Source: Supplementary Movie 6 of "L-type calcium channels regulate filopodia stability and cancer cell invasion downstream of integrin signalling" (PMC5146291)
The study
The authors work with cultured human cancer cells and ask how filopodia, thin actin-rich protrusions of the cell edge, are controlled, and whether L-type calcium channels play any part in this. They use drugs, gene silencing and live imaging.

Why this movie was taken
It is the amlodipine besylate (10 µM, an L-type calcium channel blocker) condition of a set that also has a DMSO control and a second blocker, felodipine. MDA-MB-231 breast cancer cells were plated on fibronectin for at least 2 h with the drug before filming. Left panel: MYO10-mCherry (labelled MYO10-RFP), a motor protein used to mark filopodia tips; it can also be in the cell body. Middle: the calcium probe GCaMP6s, brighter when calcium rises. Right: merge, MYO10 red and calcium probe green. TIRF microscopy, 100x objective, showing only the zone next to the glass; one picture every 5 s, clock from 0 to 765 s. Scale bar 20 µm.

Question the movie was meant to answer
With the drug present, how do MYO10 spots and the calcium probe signal behave over time, and how long do individual spots last and how fast do they move?

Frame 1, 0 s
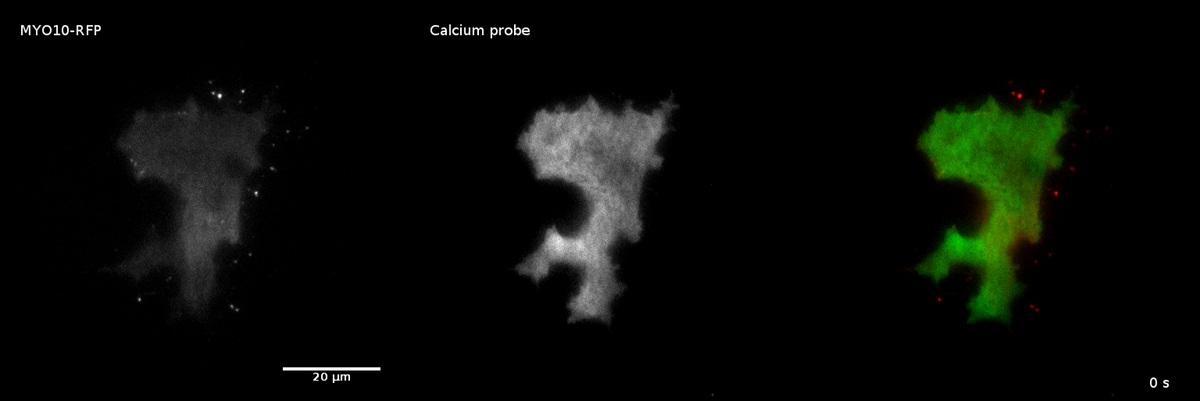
This MDA-MB-231 breast cancer cell grips fibronectin, presumably through integrins, and extends filopodia, thin bundles of parallel actin filaments that probe the surface. In other work, MYO10 walks toward the growing filament ends at filopodia tips, and its FERM domain helps activate integrins there rather than carrying them (PMC8456781), helping tips adhere. Calcium entering through L-type channels could influence whether such tips persist, for instance through calcium-dependent proteases or kinases. Amlodipine should block that entry, so the experiment asks how long MYO10 spots last, how they move, and what calcium does meanwhile.

After at least 2 h in drug, the cell is still spread, with a broad lamella, a narrower trunk and a side arm, and it still has filopodia: roughly 15–20 MYO10 spots sit up to several micrometres beyond the edge, mostly around the broad end and one flank, with a few near the narrow end. Their shafts are barely visible, so the spots stand in for the tips. GCaMP6s fills the cell body, brightest in the side arm, where MYO10 is dim. That may mean higher local calcium, but closer membrane contact, uneven probe or uneven laser excitation could each do the same in TIRF. Residual calcium signal is expected, since other sources remain and GCaMP6s has baseline fluorescence. Spot lifetime and speed need later frames.

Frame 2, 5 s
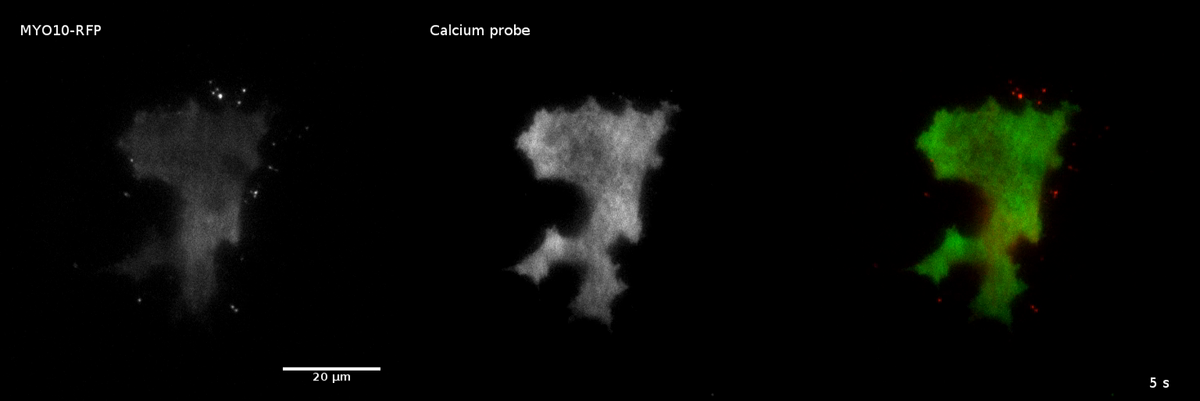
The cell keeps almost the same footprint over 5 s, and its calcium cannot be read from the change in GCaMP6s. The probe dims and brightens in straight, parallel bands that run through lamella, trunk and arm alike, ignoring the cell's outline and the open space between lamella and arm, while MYO10 in the cell body does not change. A calcium wave spreading through cytoplasm should bend with the cell's shape, so shifting laser interference, which is known to stripe TIRF fields (PMC4550233), is the likelier cause. The bright side arm is therefore no evidence of high local calcium, although a smaller calcium change could be hidden beneath the bands.

Most filopodia tips persist: the main MYO10 spots at the broad end, flank and narrow end stay within about a micrometre of their earlier places. A few faint spots appear off the concave edge and beyond the side arm, and some on the lower flank fade. These may be tips forming or disassembling, or simply entering or leaving the TIRF zone.

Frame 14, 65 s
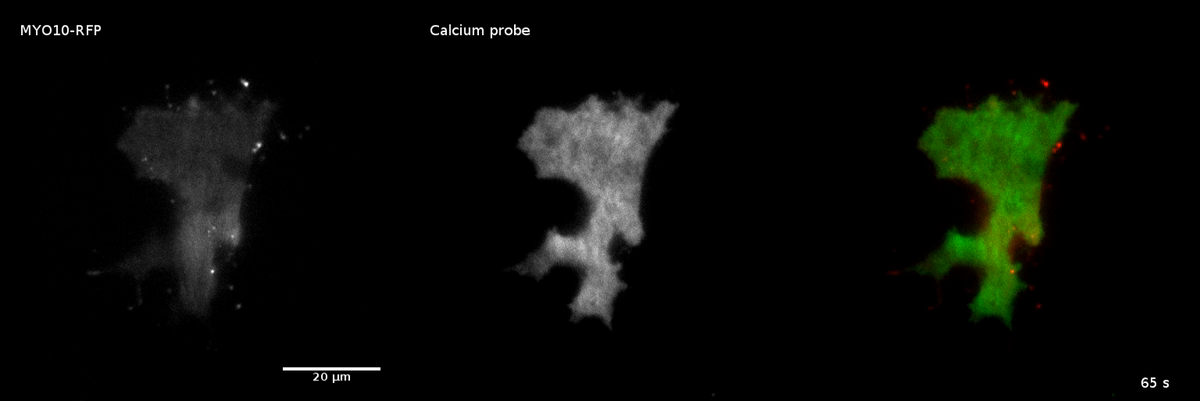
The cell's filopodia keep turning over while its calcium shows nothing that can be called a signal. The GCaMP6s bands slide across the cell toward the arm side and settle by about 20 s, after which the pattern stays steady to 65 s; MYO10 in the cell body does not follow them. That fits excitation light settling at the start of the recording better than a calcium event that was buffered or pumped away.

Tips in the original MYO10 cluster at the broad end behave differently from one another. The brightest stretches into a streak by 10 s and is lost within about 25 s, but two fainter neighbours stay within a few tenths of a micrometre up to 65 s, so one small region holds both brief and anchored filopodia. On the flank, a bright spot shifts about 2 µm toward the cell between 45 and 55 s as a small edge protrusion nearby flattens, suggesting retraction. Thin MYO10-marked processes emerge beneath the arm by 25 s and at its tip by 65 s, and a bright new tip appears at the broad end's flank corner. Filopodia thus still form and withdraw in amlodipine, without a visible cell-wide calcium change.

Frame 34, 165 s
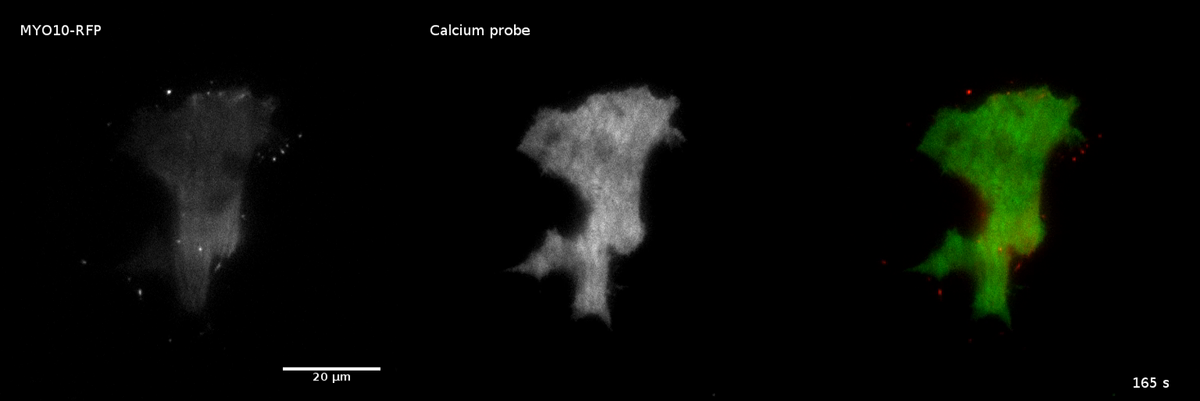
The cell's broad edge now advances while its narrow end slims. The scalloped front of the lamella fills in and moves out by up to about 2.7 µm near the flank corner, and by 165 s MYO10 gathers in short patches along this advancing edge, as expected where actin filaments grow against the membrane. On the flank a small pointed protrusion emerges by 130 s and extends to 165 s, behind a group of MYO10 spots already present at 100 s. That order suggests adhesive filopodia preceded and perhaps guided actin-driven spreading there. The lower trunk narrows as its lateral spikes withdraw.

One tip at the broad end, present since about 75 s, stays within about a micrometre, but at 135–140 s it scatters into several fainter spots and a single bright one re-forms nearby by 145 s. MYO10 may have spread along the shaft or neighbouring filopodia and regathered, or a neighbour may have taken the place, so its identity is only probable. One of the first tips at the broad end still holds its position at 165 s.

Calcium shows no cell-wide rise. The bright GCaMP6s patch in the inner arm and the brightest flank-corner tip both vanish in the single step from 85 to 90 s, when the picture also snaps into sharper focus, so neither loss can be read as calcium falling or a tip retracting.

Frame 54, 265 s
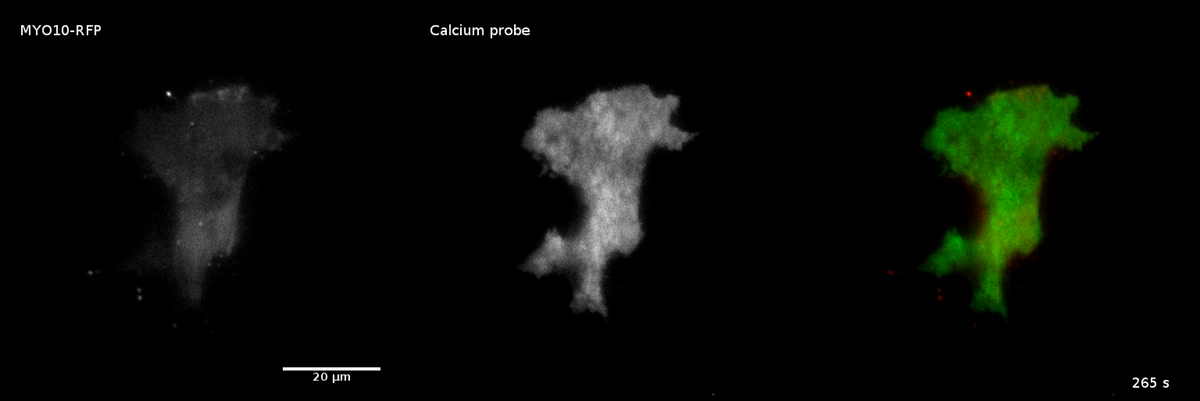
The cell now looks polarised: its flank protrusion pushes outward while the opposite end pulls in. The point on the lamella's flank advances about 3 µm, mostly by 240 s, then stalls. The group of MYO10 spots ahead of it thins to one distant tip beyond the point and one or two on its rearward side by 200 s, and the distant tip is gone by 250 s. Filopodia may therefore help start spreading there without having to persist, although bleaching may hide faint tips. MYO10 meanwhile thickens into a nearly continuous row of patches along the broad edge, which has almost stopped advancing. The side arm shortens by roughly 3 µm and the narrow end by about 2 µm, presumably through actomyosin contraction and weakening adhesion.

A tip at the broad end has probably lasted since about 75 s, some 190 s, wandering by only a micrometre or two. It is not always a single spot: it trails a streak along its shaft from 190 s and breaks into several spots at 205–225 s before re-forming, so MYO10 moves within this filopodium, or between neighbours, while the structure stays. In contrast, a bright spot on the lower trunk flank at 215 s is gone by 260 s.

Calcium still shows no cell-wide rise; GCaMP6s brightens locally in the arm's upper lobe from 215 s, where membrane folding during retraction could also add signal.

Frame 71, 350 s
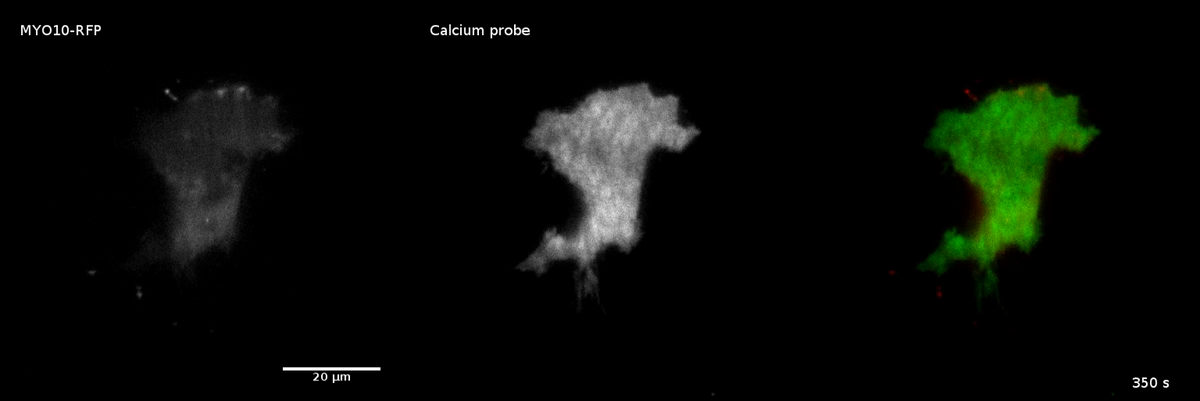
The cell is withdrawing its narrow end, which now looks like a retracting rear. The solid tail of 265 s frays by 295 s, splits into strands by 320 s, and by 350 s only thin threads remain below the trunk, probably retraction fibres still stuck to fibronectin as actomyosin pulls the cytoplasm in. GCaMP6s and MYO10 both fade there, so loss of cytoplasm from the TIRF zone explains the dimming better than a calcium fall. Elsewhere GCaMP6s has only crept up as the cell compacts, without a sudden rise, so this withdrawal needs no visible global calcium signal.

The long-lived tip at the broad end holds until 320 s, then lengthens and splits into two spots about 2 µm apart along one line toward the cell at 340–345 s. It has probably lasted about 275 s; part of its MYO10 may be moving rearward along the shaft. The outermost spot beyond the arm stays fixed although the arm has pulled back, suggesting firm anchorage, whereas a second one beneath the arm begins to creep inward by about half a micrometre. By contrast, a spot near the opposite lamellar corner peaks around 295 s and is gone by 310 s, while MYO10 along the broad edge concentrates into two brighter patches.

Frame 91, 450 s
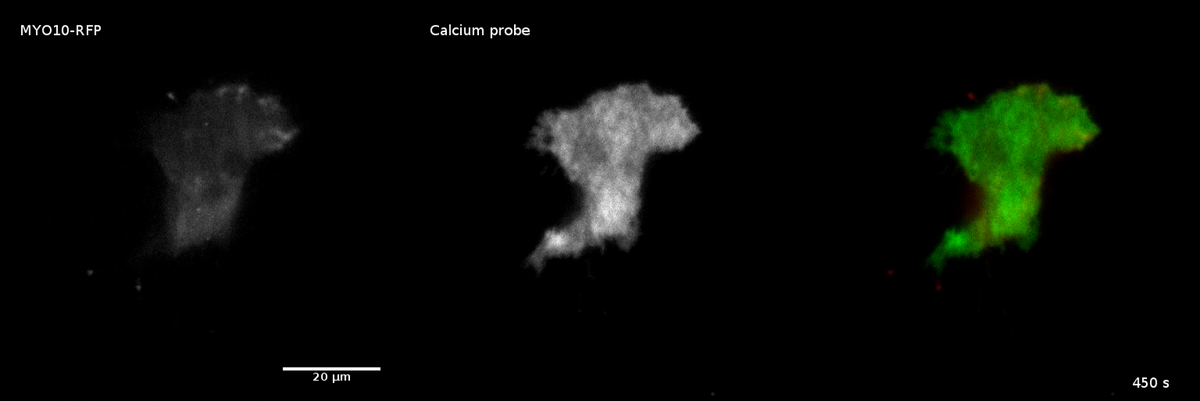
The cell is widening its flank protrusion while its rear and the opposite corner lose contact. Between 385 and 450 s the notch beside the protrusion fills and MYO10 gathers in bright streaks behind its point, consistent with actin-driven sideways spreading, although the point itself does not move forward. The opposite corner becomes ragged and opens small gaps by 415–450 s as GCaMP6s and MYO10 both fade there, so thinning or lifting membrane is likelier than a calcium fall. The rear threads thin to faint lines, but their far ends stay where they were, so these retraction fibres remain stuck to fibronectin.

GCaMP6s brightens in the inner arm and lower trunk, without a sudden cell-wide rise. This may be local calcium, or cytoplasm packed closer to the glass by retraction.

The long-lived tip at the broad end persists, now probably about 375 s old, moving only about a micrometre in 100 s. It alternates between spot and streak, which weakens my suggestion of steady rearward MYO10 movement. Beyond the arm, the outermost tip does not move, but the one beneath the arm is drawn about 1.5 µm toward it by 440 s, so neighbouring filopodia differ in how firmly they hold.

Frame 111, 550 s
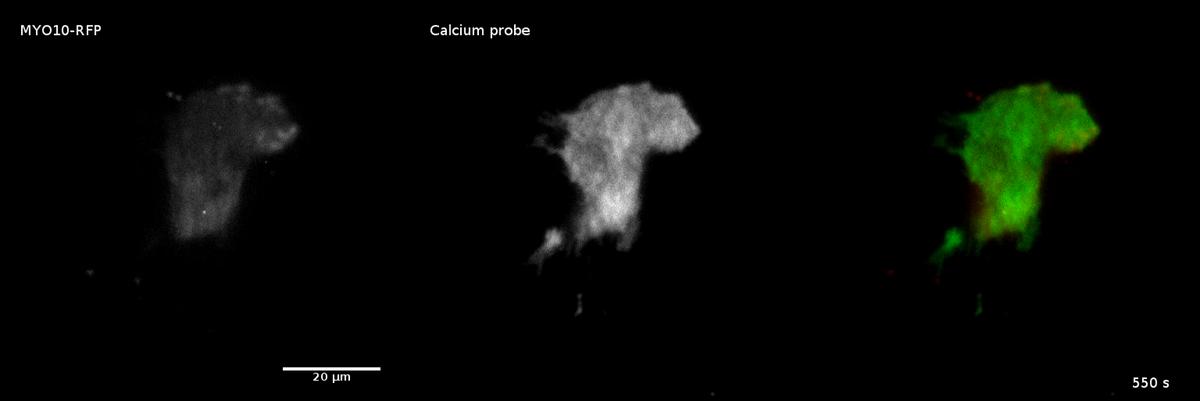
The cell keeps withdrawing its rear, and the side arm separates from the trunk at the glass. The bridge thins into strands from about 500 s and is reduced to a couple of faint ones by 550 s, while the outer lobe stays in place, probably held by adhesions as actomyosin pulls the trunk away. The cytoplasm may still be continuous above the TIRF zone. The ragged lamellar corner likewise withdraws, leaving finger-like remnants, while the flank protrusion holds without clear advance.

GCaMP6s shows no cell-wide rise, but one of the faint rear threads flashes between 545 and 550 s, far above its earlier level, with no matching MYO10 and no movement. Local calcium entry into a stretched or damaged retraction fibre is probable, though cytoplasm moving in or renewed contact is possible.

The long-lived MYO10 streak resolves again into two spots a little under 2 µm apart, with the outer one probably now about 475 s old. Beyond the arm, one tip stays fixed; the other, still from 440 to 480 s, then dims and is drawn a further 1–1.5 µm inward, about 3.5 µm in all since 300 s, as the arm retracts.

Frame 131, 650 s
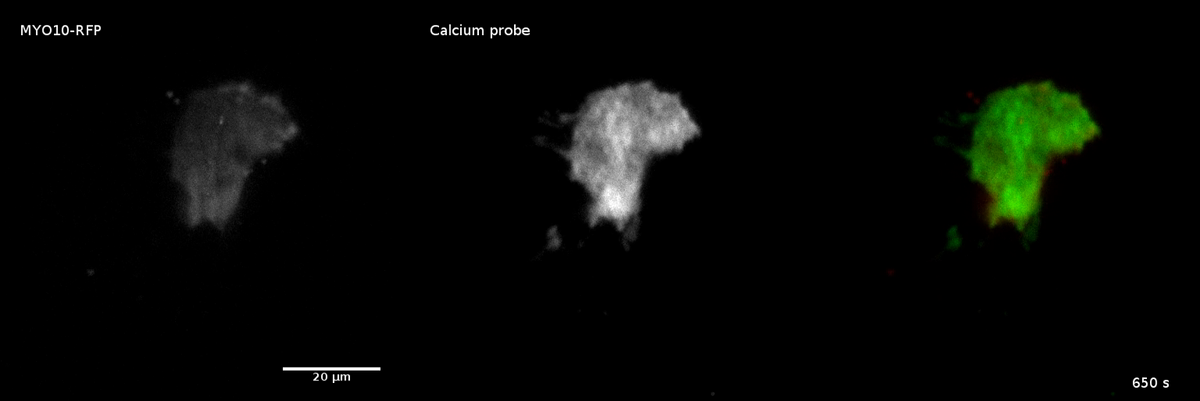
The cell is losing its last broad holds at the rear, and the detached arm lobe now lets go too. The lobe's tail fades first, then its body dims sharply between 615 and 650 s without sliding toward the trunk, so it is probably lifting from the glass or draining. The adhesions I suggested therefore no longer hold it fully. The rear of the trunk narrows, pulls in by about 2 µm and breaks into points, while GCaMP6s concentrates just above, plausibly from compacted cytoplasm; calcium shows no cell-wide rise.

The rear thread's flash is over by 555 s, so it lasted less than 10 s. The thread ends remain faintly in place afterwards, which argues against the fibre simply touching and leaving the glass. The thread is dimmer than before the flash, so it may have taken in calcium and then leaked its probe, perhaps by tearing; this is a guess.

MYO10 at the flank protrusion dims while its point stays put, consistent with stalled advance. The long-lived outer tip at the broad end persists, now probably about 575 s old, beside its companion. Beyond the arm, the drifting tip moves about another micrometre inward and disappears by about 600 s, but the fixed one stays almost motionless, though fainter, as the lobe recedes. Firm anchorage thus outlasts nearby cell contact for that tip, even with amlodipine present.

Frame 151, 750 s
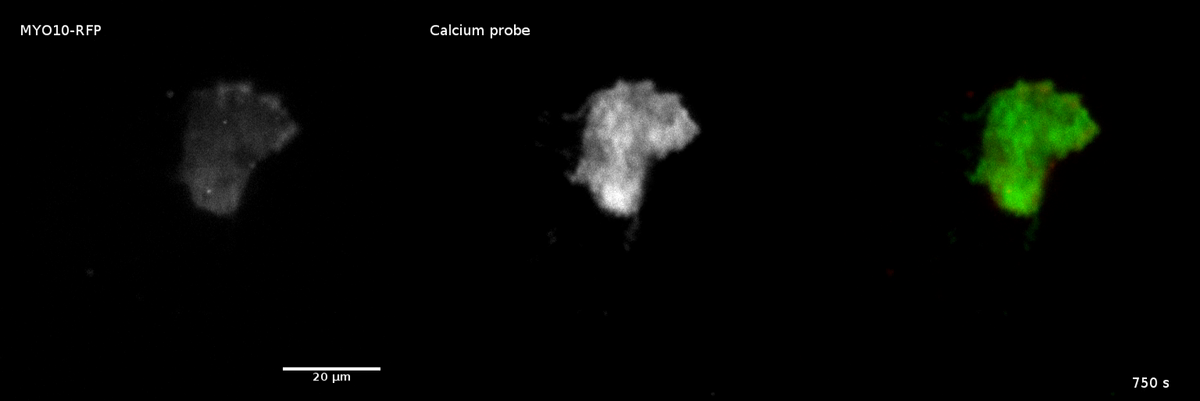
The cell finishes tucking in its rear while its broad end stays put. The points at the trunk's base are gone by 685 s, and the rear then rounds up, 3–4 µm in from where it was, consistent with stretched adhesions giving way under actomyosin tension. The arm lobe dwindles to faint remnants, and one flank of the lamella pulls in by about 2 µm, leaving thin strands behind. GCaMP6s stays brightest in the compacted rear without a cell-wide rise.

The MYO10 patches that have long lined the broad edge and flank point remain, and by about 735–750 s two of them send short streaks inward while the margin itself hardly moves. They may mark the bases of actin bundles rooted in the lamella, without net protrusion. A MYO10 spot brightens inside the rear from about 670 s, briefly joined by a second. Such spots have come and gone within the trunk before, so this is probably a ventral cluster rather than a tip.

The outer tip at the broad end has probably lasted about 675 s, though its companion drifts toward the cell and disappears by about 720 s. The fixed tip beyond the lost arm also remains, faintly. Both lifetimes are therefore minimum estimates.

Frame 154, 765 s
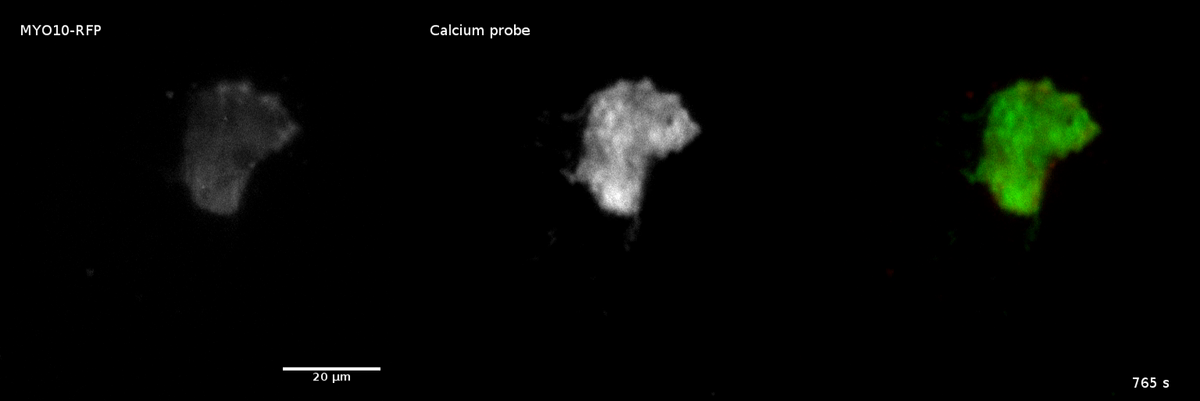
The cell settles into a nearly steady, compact shape: the rounded rear and the broad edge stay put, and the thin fibres left behind by the rear and flank remain, suggesting that the fast phase of withdrawal is over for now. GCaMP6s keeps its uneven pattern, brightest at the rear, with no cell-wide rise. A small dim pit near the flank protrusion becomes sharper by 765 s, perhaps where membrane lifts from the glass or a vesicle excludes the probe.

The MYO10 spot inside the rear fades by 760 s to a faint spot that has shifted about a micrometre by 765 s, roughly 95 s after it brightened, so this probable ventral cluster is dispersing, moving or leaving the TIRF zone. The outer tip at the broad end, now probably about 690 s old, and the fixed tip beyond the lost arm, in place since about 220 s, both outlast the recording without measurable drift. In amlodipine this cell therefore keeps a few firmly anchored tips alongside many brief ones; whether the drug shifts that balance needs comparison with untreated cells.

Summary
This MDA-MB-231 cell grips fibronectin, presumably through integrins, while its filopodia probe beyond the edge. Actin assembly would push the edge outward and actomyosin pull weakly held regions inward. MYO10 spots mark probable filopodia tips.

At 0 s, after at least 2 h in amlodipine, the cell had a broad lamella, a trunk and a side arm, with about 15–20 peripheral MYO10 spots. The GCaMP6s bands that moved in the first 20 s were straight and ignored the cell's shape, so they probably came from the excitation light, and the jump at 85–90 s came with a change of focus; neither is a calcium event. Tips formed and vanished, the broad edge advanced and filled with MYO10 patches (by 165 s), and a flank protrusion advanced behind a group of MYO10 spots (130–240 s), then widened without moving forward (385–450 s). The narrow end frayed into fibres by 350 s. The arm was nearly separate at the glass by 550 s and lost most contact by 650 s, and the rear rounded up after 685 s. By 765 s the footprint had shrunk by about 40% and few peripheral spots remained. One retraction fibre flashed with GCaMP6s at 550 s, for less than 10 s. None of this can be assigned to amlodipine from one cell.

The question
The movie answers partly. Most MYO10 spots are brief: among spots near the edge followed for at least two pictures, the median track lasts about 20 s and about one in six lasts a minute or more. A few are anchored: one broad-end tip probably lasts from 75 s to the end, about 690 s, with breaks into several spots at 135–140 and 205–225 s, and one beyond the arm holds from about 220 s to the end. From 165 to 765 s the first shows a net displacement of about a micrometre or less, roughly 0.1 µm/min. Others move: one beneath the arm was drawn inward about 4.5 µm between 300 and 580 s, about 1 µm/min, and a flank spot moved about 2 µm in 10 s (45–55 s), if it was one spot. GCaMP6s shows no sudden cell-wide rise, only a slow brightening of about 20% in the part of the cell that stays on the glass.

In the companion DMSO cell the median track is 25 s and about one in four lasts a minute or more; in the felodipine cell they are 20 s and about one in nine. The direction fits less stable tips with L-type channel blockers, but this is one cell each, tracking breaks up spots that split, immobile specks around the DMSO cell lengthen its values, and bleaching may hide tips. The DMSO cell also had one brief cell-wide GCaMP6s rise of about a quarter, of a kind not seen here.

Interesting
The spot beyond the lost arm remains at 650 and 765 s, when the main cell edge lies some 20 µm away. It could be a membrane remnant left on fibronectin rather than a live tip, so counting it would inflate lifetimes. Its persistence is clear, its nature uncertain. A membrane dye, live actin label and MYO10 photobleaching would test this.

The retraction fibre that flashed at 550 s stayed attached but was dimmer afterwards. A stretched fibre may let calcium in and then leak its probe, which would be calcium entry that amlodipine does not stop. It happened once and lasted one picture, so confidence is low; faster imaging with a volume marker in the fibres would test it.

As the rear withdraws, MYO10 spots ahead of the cell become fewer, while short patches line the broad edge from 165 s to the end. The cell may be switching from long filopodia to edge-bound MYO10. I am moderately sure of the change, less of the cause, since bleaching could contribute. Brighter tags and a lower light dose would help.

GCaMP6s concentrates in the contracting rear (650–765 s). This could be local calcium promoting contraction or compacted, closer cytoplasm. Confidence in calcium is low; a ratiometric sensor or calcium-insensitive volume marker would separate them.

